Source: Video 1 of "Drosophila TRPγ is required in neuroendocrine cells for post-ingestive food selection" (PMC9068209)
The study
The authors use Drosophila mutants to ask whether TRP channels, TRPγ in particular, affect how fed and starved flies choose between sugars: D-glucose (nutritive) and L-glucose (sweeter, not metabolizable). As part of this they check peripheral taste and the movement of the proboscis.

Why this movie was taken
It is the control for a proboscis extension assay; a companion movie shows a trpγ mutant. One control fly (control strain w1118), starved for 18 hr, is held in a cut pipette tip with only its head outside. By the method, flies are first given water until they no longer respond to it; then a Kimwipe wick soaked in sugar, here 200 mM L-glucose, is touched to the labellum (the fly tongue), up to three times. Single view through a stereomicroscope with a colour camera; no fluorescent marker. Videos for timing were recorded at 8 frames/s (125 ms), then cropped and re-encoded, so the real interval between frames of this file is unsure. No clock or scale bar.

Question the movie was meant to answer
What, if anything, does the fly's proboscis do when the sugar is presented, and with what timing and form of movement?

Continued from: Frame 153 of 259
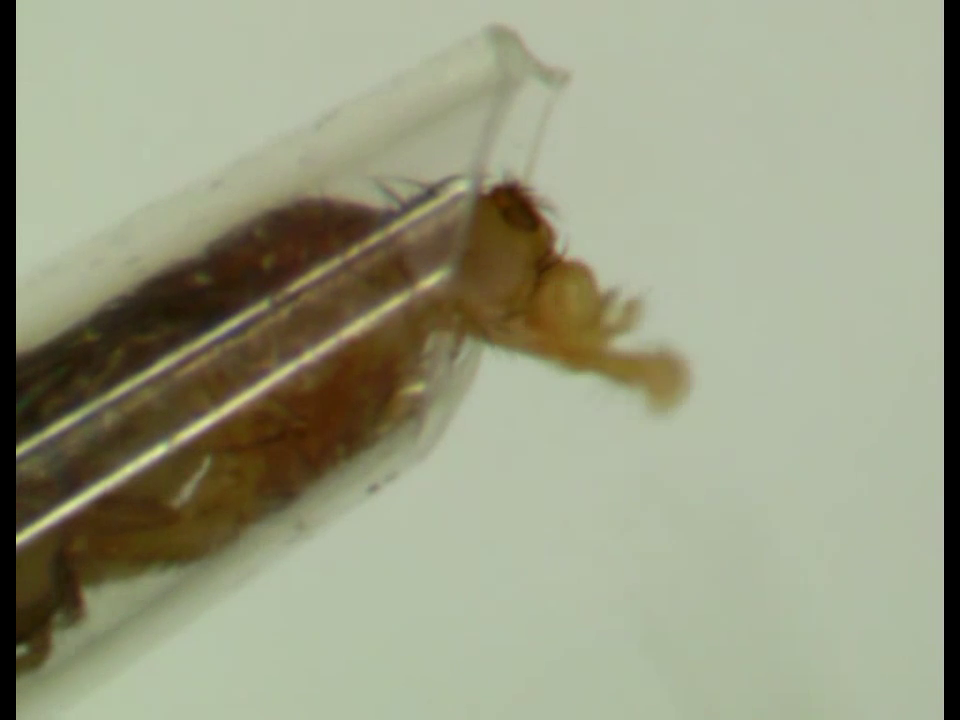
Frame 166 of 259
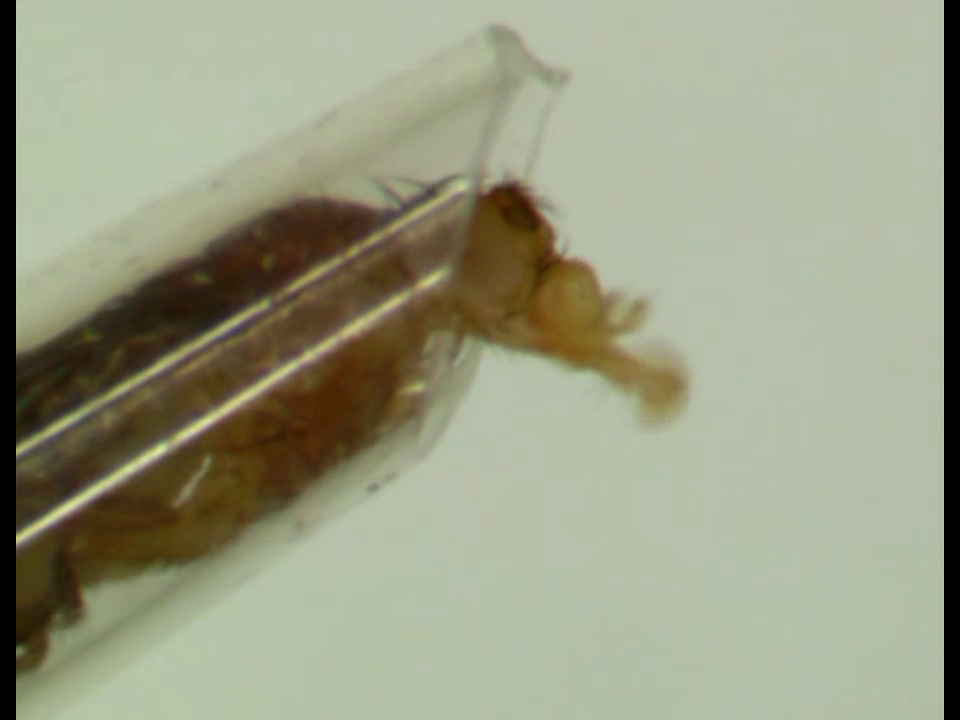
The proboscis stays extended with no sugar touching it, and only its tip then moves. The rostrum, haustellum and labellum hold their posture for most of the interval. In one step at the end, the outer haustellum tilts slightly downward and the labellum changes from a compact knob to a denser core with faint, pale margins above and below. The rostrum and head barely move, so this is mainly a distal adjustment rather than retraction of the whole organ.

The pale margins could be labellar lobes starting to spread, or the labellum sweeping during the exposure; this view cannot separate them. Either would fit distal muscles still being driven, since in other work the rostrum, haustellum and labellum have separate motor neurons. Residual L-glucose on the bristles or lingering feeding-circuit activity could sustain this, though it might also be the first sign of folding. Repeated frames leave the true duration of the hold unknown. The legs now look still.

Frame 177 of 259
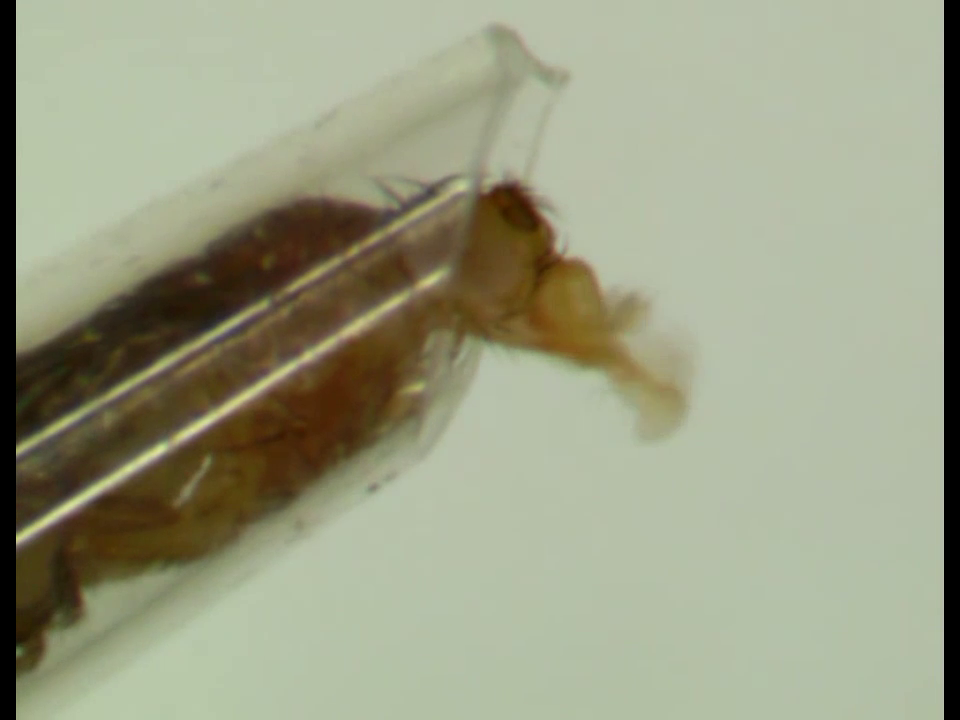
The fly is moving its extended proboscis on its own, now clearly swinging the outer part. The posture holds for most of the interval. Then, in one step, the haustellum bends down and the labellum smears into a fan, its denser tip lower and a faint ghost trailing above it and along the stalk. Spreading lobes would not smear the stalk, so this favours a sweep caught within one exposure (or blended frames) for the pale margins seen earlier too, though lobe spreading is not excluded. The maxillary palps also blur while the head stays still, so the rostrum that carries them probably moves slightly as well.

With no wick to push it, this needs ongoing muscle activity, probably alternating drive at the rostrum–haustellum joint. It could be searching for the lost sugar, fuelled by residual L-glucose or lingering feeding-circuit activity, or an early stage of folding. A single smear gives neither direction nor rhythm, and the proboscis has not retracted.

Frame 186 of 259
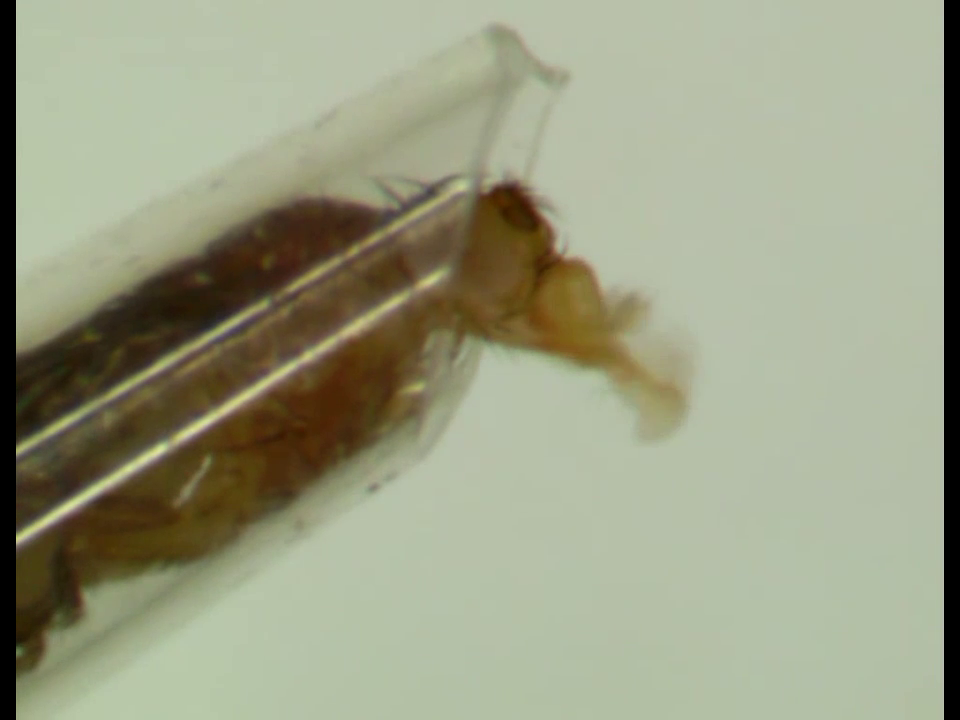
The fly shows no new movement: the proboscis stays extended with its haustellum bent down, and the labellum keeps exactly the same fan-shaped smear and faint ghost, while the head, palps and legs are unchanged. A moving labellum could not leave an identical blur in one fresh exposure after another, so this is almost certainly one captured moment shown repeatedly rather than a muscular hold.

This strengthens the case that other unchanging stretches, including the apparent wait before extension, also contain repeats and should not be timed by counting frames. It also leaves the physiology where it was: the distal proboscis was caught in mid-sweep without sugar contact, probably under continuing motor drive, but whether it was searching, swinging back and forth, or starting to fold needs the next real view of the fly.

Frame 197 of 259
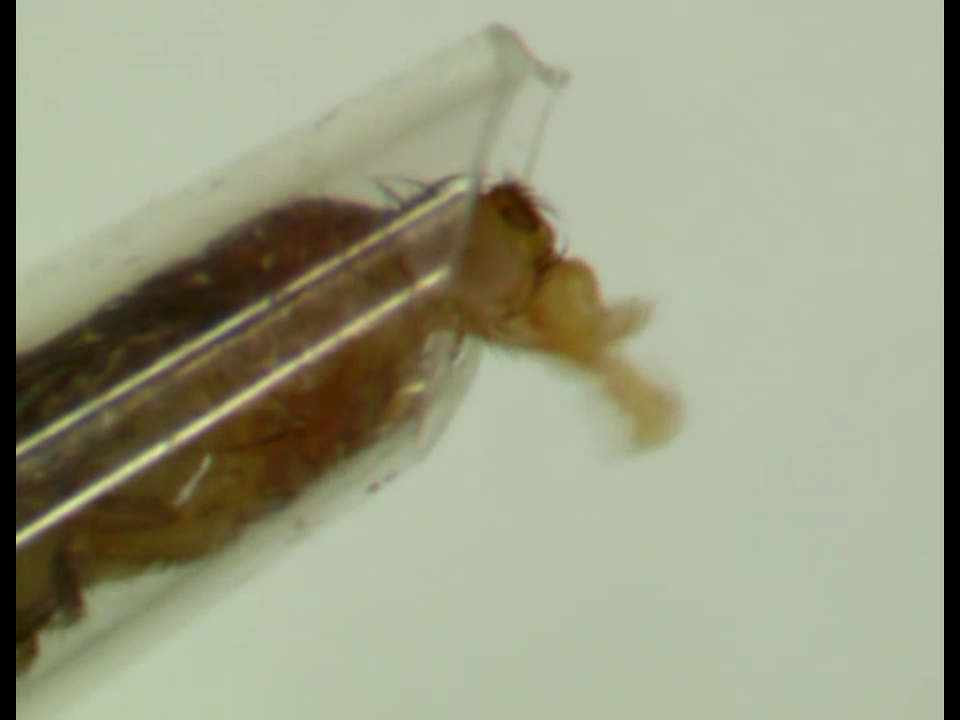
The fly keeps moving its extended proboscis without sugar, and the direction is now partly readable. Early in the interval the labellum becomes a clearer, foot-shaped pad at the lower end of the bent haustellum while the ghost above fades, so the earlier smear was probably a downward sweep that ended here. The flared pad might be a labellum with parted lobes or one simply seen at an angle.

That posture holds until a last step, when the outer haustellum and labellum blur again, with a faint trail now on the side facing the body. The palps blur too, so the rostrum probably shifts slightly, but the head is steady and the proboscis remains out.

Renewed movement fits continuing drive to the haustellum and labellum muscles, perhaps from residual L-glucose or persistent feeding-circuit activity. The body-side blur could be the haustellum beginning to fold or another searching swing; it does not yet show retraction, and two smears do not establish a rhythm.

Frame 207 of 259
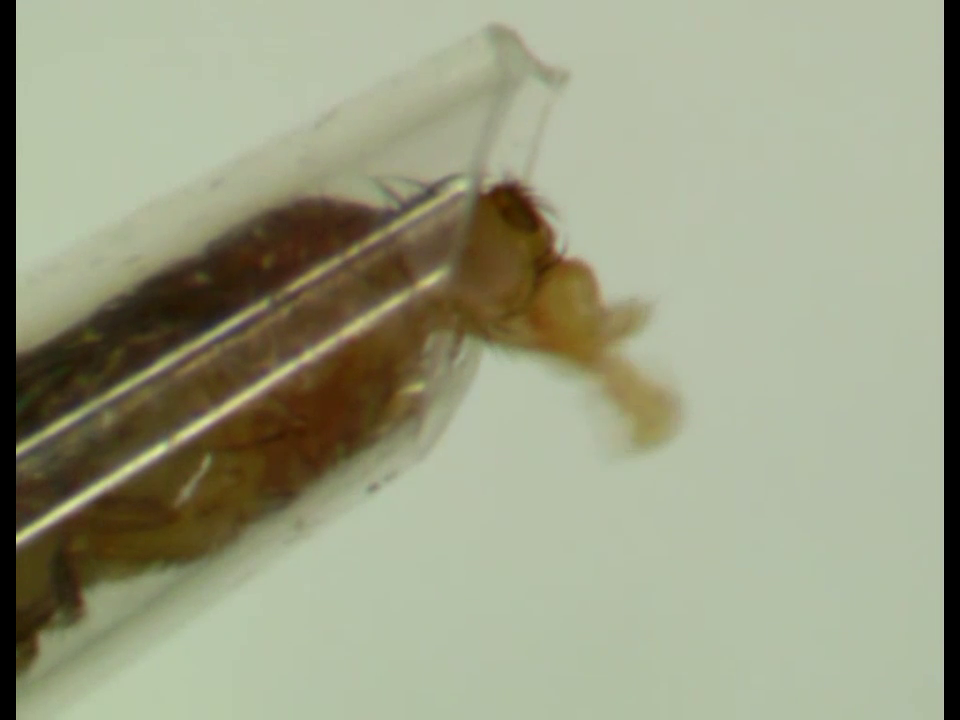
The fly shows no new movement: the proboscis stays extended with the haustellum bent down, and the labellum keeps the same blur, faint body-side trail and softened palps throughout, while the head, legs and trunk are also unchanged. As before, a smear that never alters is probably one captured instant repeated, so it does not show muscles holding the organ still.

The interval therefore neither supports nor weakens the two readings of that last swing, a searching movement or the start of folding. What remains secure is that, in the latest real view, the rostrum was still out after the wick had gone and the outer proboscis was in motion, which probably means its motor neurons were still active. How long that activity outlasts sugar contact cannot be read from the frame count.

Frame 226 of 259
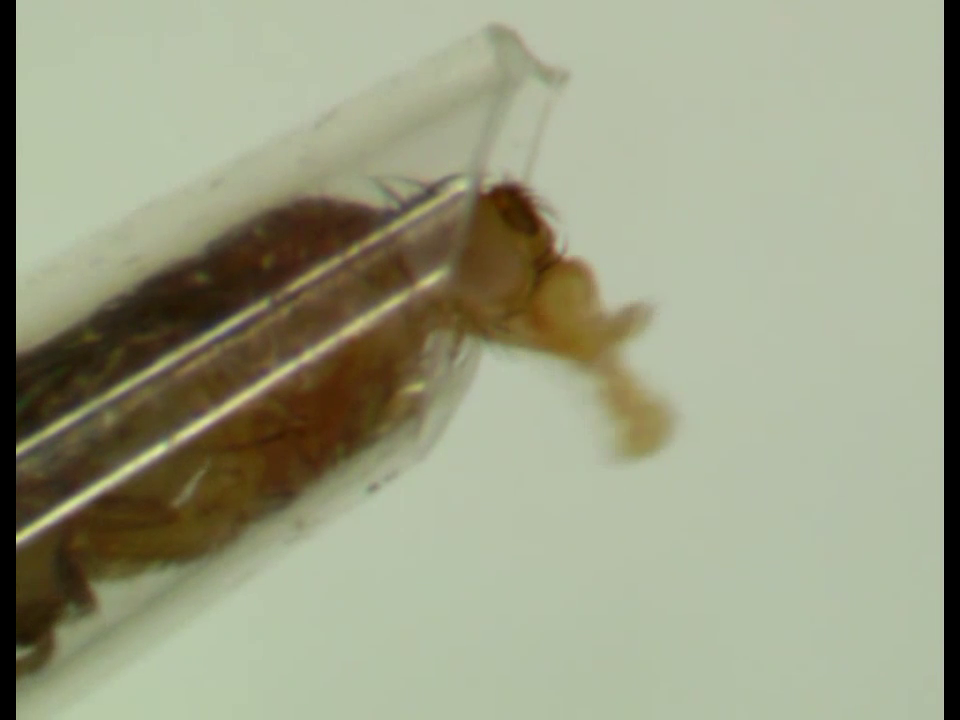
The fly partly draws its proboscis in and sends it back out with no sugar present, so the last swing was not the start of a completed retraction. The outer proboscis first smears into a broad fan, then hangs closer to the body in a narrower blur, and finally returns outward as a clearer stalk and labellum, near its starting posture. The rostrum takes part: during the inward swing its rounded front narrows, the palps separate and dip, and the base of the haustellum moves back toward the head by roughly a third to a half of the length of the outer proboscis; all three then recover. The head does not move, so this is movement of the proboscis itself.

This reversal therefore looks like a partial retraction of the rostrum combined with flexion of the haustellum, followed by renewed extension, rather than a haustellum swinging from a fixed base. It could be searching for the lost wick, or an attempt to fold overridden by lingering sweet input. Residual L-glucose and persistent feeding-circuit activity remain equally plausible. With only about three new views, faster cycles could be missed, so no rate can be given. The dark appendage inside the tip shifts during the inward swing and then rests as the proboscis returns, showing renewed leg movement.

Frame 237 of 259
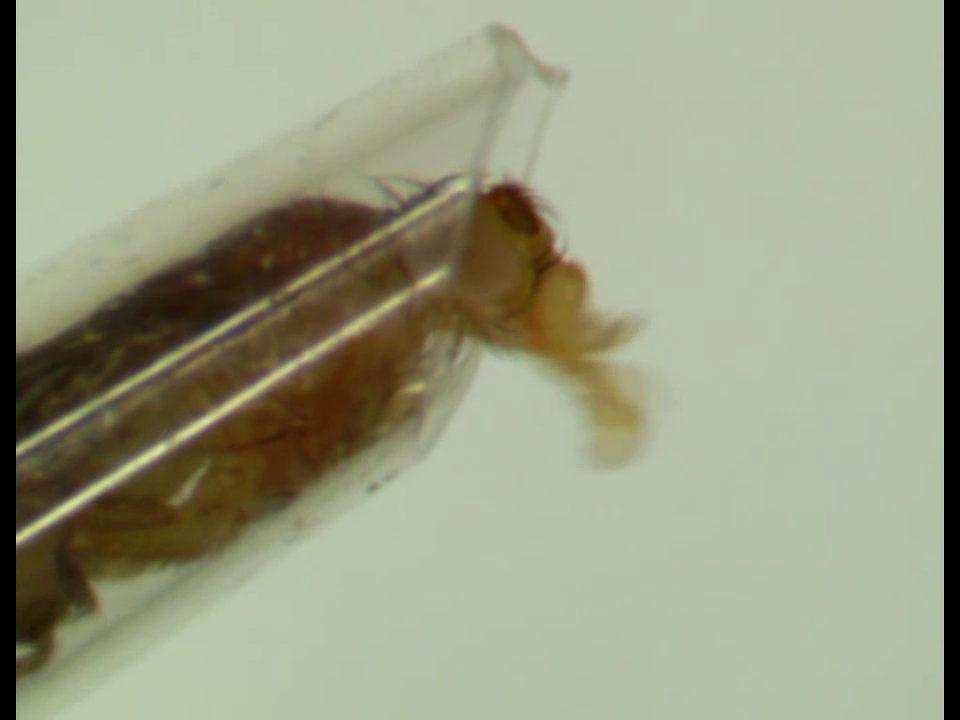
The fly begins another swing of its proboscis toward the body, still with no sugar present. The proboscis holds for most of the interval, probably one view repeated. Then, in the last step, the outer proboscis sits closer to the body and points more steeply down, with a faint trail left on its outer side. The labellum smears, so it was probably caught in motion. The palps separate and dip again and the rounded front of the rostrum looks narrower, so the rostrum pulls in a little while staying out. The head and legs do not visibly move.

This resembles the previous inward swing, including the palp dip, and so strengthens the idea of repeated swings in which the haustellum flexes while the rostrum partly gives way. Lingering sweet input or feeding-circuit activity could support it. Since that earlier swing reversed, this one alone does not signal retraction, though waning rostrum drive could also begin this way. The rhythm remains unmeasurable.

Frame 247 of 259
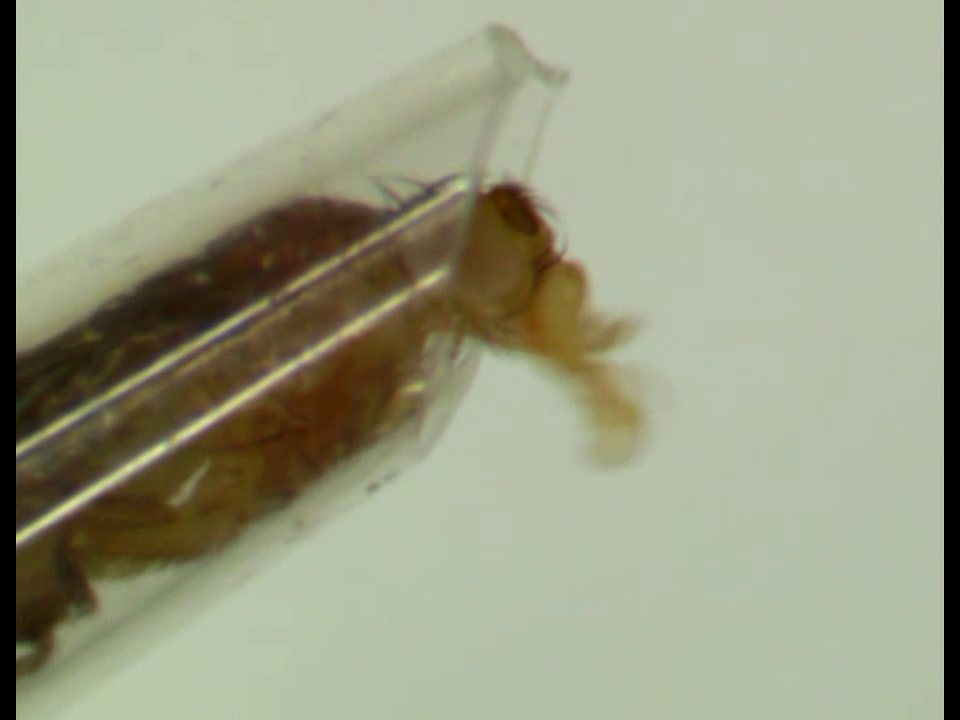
The fly shows no new movement: the proboscis stays out with its haustellum angled toward the body, and the labellum keeps the same smear and faint outer trail throughout, while the palps, head, legs and trunk are also unchanged. As with the earlier frozen blurs, this is almost certainly one instant of the swing shown repeatedly, so it is not evidence that the haustellum muscles are holding a flexed posture.

The interval therefore cannot show whether this second inward swing reverses, as the first did, or continues into folding. The latest real view still has the rostrum extended and the outer proboscis in motion after the wick has gone, which fits continuing motor output. Whether residual L-glucose on the bristles or lingering feeding-circuit activity sustains it remains open, and the frame count gives no duration.

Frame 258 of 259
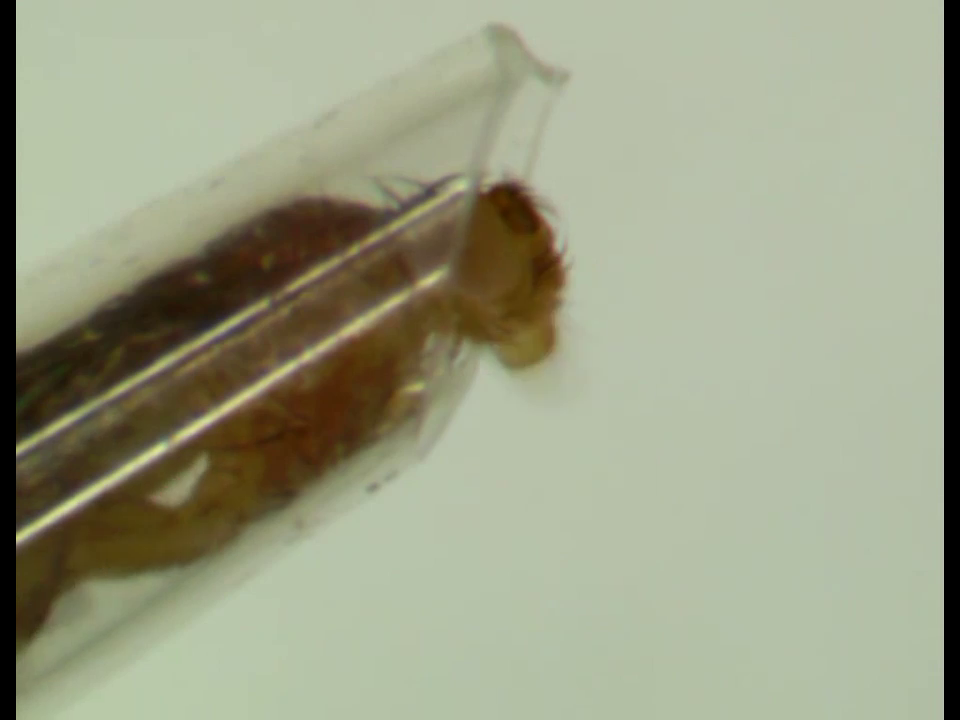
The fly ends its feeding response by retracting the whole proboscis. The haustellum first edges a little further toward the body while the rostrum stays out. Then, by the final view, the rostrum, palps and haustellum are all tucked away, and the rounded labellum sits under the face much as it did before contact. A faint ghost below and in front of it is probably a trace of the rapid inward movement.

This second inward swing therefore led to folding, although an unseen outward swing could fit between views. In the earlier swing the rostrum gave way only partly and came back; here its extensor drive has probably fallen and retractor muscles have pulled it fully in, which in other work can be an active step with its own motor neurons (PMC5315463). Fading sweet input or feeding-circuit activity without the wick could explain this; satiety is unlikely after so brief a contact.

The legs also make their largest movement of the movie, the dark appendage swinging away and the gap beside the body widening. The movie ends with the proboscis folded, so it cannot show whether this retraction lasts. Repeated frames still prevent reliable timing.

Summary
In a hungry fly, sweet neurons in the labellar bristles report sugar on contact to the subesophageal zone, where motor neurons for the rostrum, haustellum and labellum are driven (known from other work). Here the proboscis stayed folded while the wick approached (frames 1–103), so nearness alone did not trigger it. The wick met or overlapped the labellum by frame 113. By frame 135 the rostrum had swung out onto it; it pushed further by 142, and the slender haustellum was fully in view by 153, as the wick left. Base before outer segment fits the known order of sugar-evoked extension (PMC5315463).

The fly then kept the proboscis out without sugar. At first the haustellum bent down from a nearly still rostrum (frames 153–187). Later the rostrum joined in: it partly retracted as the haustellum swung inward, then re-extended (frames 208–226). A second inward swing (from frame 237) was followed by folding of the whole proboscis by frame 258. Drive to both segments therefore probably varied until sweet input or feeding-circuit activity faded. Many frames repeat: only about 25 distinct new views follow the opening, so frame numbers give order, not reliable durations.

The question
The control fly extends its proboscis to 200 mM L-glucose, fully and in an organised way, then moves its segments and retracts. Form is answered well: folded at frame 123, extended onto the wick at 135, near-full at 153, moving through 251, folded at 258. Timing is answered only partly. Extension appears two new views after apparent contact (frame 113); if each view is 125 ms, the delay is roughly a quarter of a second, and anywhere from about 0.1 to 0.4 s, but exact contact is unseen and the interval unsure. On the same assumption the proboscis stays out for a little over a second after the wick leaves. Lobe spreading and drinking cannot be judged. One fly and one presentation cannot separate sweetness from touch. In the companion movie the trpγ mutant also extends, stays out after the wick leaves, swings its haustellum and then folds, so nothing in this form visibly requires TRPγ; the mutant stays out for more views (17 against 10 after the wick leaves), but one fly of each cannot make that a difference.

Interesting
1. The haustellum first bends alone, then the rostrum and haustellum swing inward and back together (frames 166–226). The segments may receive separate drive that is combined for a partial retraction, perhaps for searching. The movement is clear; its purpose and any rhythm are guesses. High-speed video while silencing individual motor neuron types would test this.

2. Extension outlasts visible sugar contact (frames 153–251). Residual L-glucose on the bristles or persistent feeding-circuit activity could sustain it; in other work about a second of sugar changes feeding responses 20 s later, when the sugar neurons are already back to baseline (PMC9529979). Persistence is certain here; its cause and true duration are not. Brief optogenetic activation of sweet neurons leaves no residue, so lasting extension would favour persistent circuit activity; calcium imaging could locate it.

3. The legs move most near first contact and extension (frames 113–135) and at retraction (by frame 258). Taste could recruit leg motor circuits, but smaller movements before contact (such as frame 48), and a limb gap already opening at frame 103, leave struggling a good explanation; my confidence is low. Comparing leg movements across many presentations of sugar, water and dry wick would separate these.

